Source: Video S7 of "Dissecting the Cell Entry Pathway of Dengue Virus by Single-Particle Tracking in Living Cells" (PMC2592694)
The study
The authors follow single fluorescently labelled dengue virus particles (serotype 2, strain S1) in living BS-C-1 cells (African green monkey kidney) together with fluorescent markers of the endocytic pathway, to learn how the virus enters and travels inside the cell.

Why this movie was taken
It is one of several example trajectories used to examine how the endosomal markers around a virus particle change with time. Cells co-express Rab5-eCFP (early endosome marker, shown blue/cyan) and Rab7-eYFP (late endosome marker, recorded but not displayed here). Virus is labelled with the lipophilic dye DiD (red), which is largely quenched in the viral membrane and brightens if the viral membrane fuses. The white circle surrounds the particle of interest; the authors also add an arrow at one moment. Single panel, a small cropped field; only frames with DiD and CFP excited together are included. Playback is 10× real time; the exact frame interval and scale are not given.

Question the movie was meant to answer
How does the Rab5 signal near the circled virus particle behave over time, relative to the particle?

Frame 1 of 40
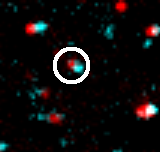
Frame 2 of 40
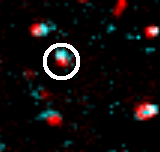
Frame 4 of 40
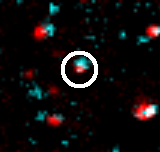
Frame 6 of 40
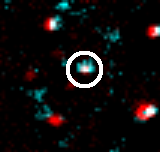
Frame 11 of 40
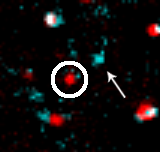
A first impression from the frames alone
A second, dim virus travels to the circled carrier and disappears there just before the Rab5 membrane separates. Seen: the dim DiD particle rests beside a stationary Rab5 endosome in frames 1-3, moves away in 4, makes a long step toward the circled virus in 5, and sits at the edge of the drawn circle in 6. In 7 it is gone from there, and a dim DiD patch lies just under the circled virus, inside the circle. No separate dim particle is visible in 8 or 9, while the circled DiD spot looks fuller by 9-11 than in 5-7. The notes recorded its jump but not its fate. Inference: its carrier may have docked or fused with the Rab5-positive carrier, so the circled spot could hold two viruses afterward. That would partly explain why circled DiD is dimmer at the start without invoking viral membrane fusion, and it places a delivery event just before the apparent division. Passage out of focus, or one virus passing behind the other, remains possible, and part of the circled brightening precedes the encounter.

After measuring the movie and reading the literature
A second virus meets the circled one, then vanishes
In one event, a faint second dengue virus moves across to the circled virus, sits beside it for one frame and is then no longer seen separately, shortly before the early-endosome membrane parts from the circled virus; whether it joined the same compartment or left the focal plane cannot be decided from this movie.

The decisive tests for a shared endosome (z-stacks, two virus colours, the Rab7 channel) cannot be run on this movie, and the one available brightness test came out mixed. What follows is one event in one of six movies.

Virus particles inside a cell ride in endosomes that meet, fuse and divide. This movie was taken to show a dengue virus leaving a Rab5-positive endosome. The first reader noticed a second, fainter virus reaching the circled one just before that.

The encounter is real. A dim DiD spot of 5-8k units rests near a Rab5 structure in frames 1-3, moves about 8 px by frame 4 and 18 px more by 5, and meets the drawn ring in 6. In 7 it lies inside the circle, 10 px below the circled virus. A two-spot fit halves the residual, and light in the circle rises by 6.4k while the core hardly changes. Blur would not add light. The same fit detects a known crossing in frame 2. The dim spot shows no Rab5 above background in 3-6.

From frame 8 no separate dim particle is found nearby. Test spots of its brightness are recovered at 69-80% of positions, with misses set mostly by the ring and other objects. It is not on the Rab5 remnant in 11-12.

Its fate is open. Against retention: frame 8 is about 4k below the sum from an injected spot, frame 12 exceeds the sum, and by 22-29 the signal has fallen back. For it: frames 9-11 are near the sum, and the visible part of the old position is empty after the carrier jumps, although more than half of it is hidden in frame 11. Shape cannot help, since an added spot within 3 px leaves no trace. A circled virus in S5 varies about twofold.

The main rival is departure out of focus. Another particle here appears abruptly and fades, and in S5 a neighbour comes within 12 px and separates. None of five other movies shows run, contact and lasting loss, though my scan is weak near the ring.

I put lasting association at 45%, including 25% for true fusion, and departure in depth at 45%. Any link to the Rab5 separation is one coincidence in time; cause is untested. A second virus is not needed to explain the brightening.

The source text, legend and Fig. 3D treat one particle. Merging virus compartments are known from vaccinia, and this paper reports virus endosomes merging with other endosomes. At most this is one new dengue instance of a known kind.

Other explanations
1) Passed under or over the circled virus and left the focal plane after 7: about 45%. For: frame 8 total is close to the single-particle level; a 15-17k spot enters abruptly at frame 18 here and drops below detection at 28 (a still shows it faintly at 28); near-contact then separation in S5 and with F2 in frame 2. Against: it stayed in focus for six or seven frames, then must vanish within one interval at contact.
2) Brightness changes of the circled virus alone (focus, motion, dequenching): about 60% as the cause of the rise, a separate question from the dim particle's fate. For: the S5 circled spot ranges 12.9k-27.6k; 5th-95th percentile ranges in S2, S3 and S4 are also wide, 12.6-32.1k, 9.5-31.3k and 21.0-38.8k raw, though some of that may include fusion; here it goes 25.4k, 18.7k, 28.2k in frames 26, 28, 37. Against: S6 is steadier (16.7-22.6k).
3) Docking without membrane merger: part of the 45%, not separable from fusion.
4) Hidden in plane under the ring or arrow: about 7%. The ring moves and covers 13% of the nearby area.
5) Frame 7 lobe as blur, noise or CFP bleed-through: under 5%.

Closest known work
Nearest: PMC4973667 (passages opened). Vaccinia in HeLa cells: fusion events between virus-containing Rab5a-positive macropinosomes seen live, and a large late macropinosome that appears to hold several virions. Same: virus carriers converge. Different: poxvirus and macropinosomes. What is left as new is only one dengue encounter, with an incoming carrier lacking visible Rab5, close in time to Rab5 separation.
PMC2592694 (source, passages opened): DENV endosomes merge with Rab5 or Rab7 endosomes.
PMC4065388 (passages opened): retrovirus carriers merge with existing Rab5 endosomes; no two-virus merger in the passages read.
PMC3764215 (search terms, no match) and PMC4935958 (one passage): nothing on two dengue or flavivirus particles meeting in one endosome in what I read.

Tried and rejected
Additive brightness as proof: frame 8 too low, frame 12 too high, 22-29 back down, and single circled spots vary without a partner. Spot shape after 7: an injected dim spot within 3 px leaves no trace, so shape decides nothing. Empty vacated site as a strong test: downgraded, 57% masked in frame 11. Frame 10 elongation: not relied on, blur possible. Transport with the Rab5 remnant: not supported, no DiD there in 11-12. Brightening before the encounter: not supported in frames 3-6. Automated scan of other movies as a full negative: rejected, since it misses the S5 contact.

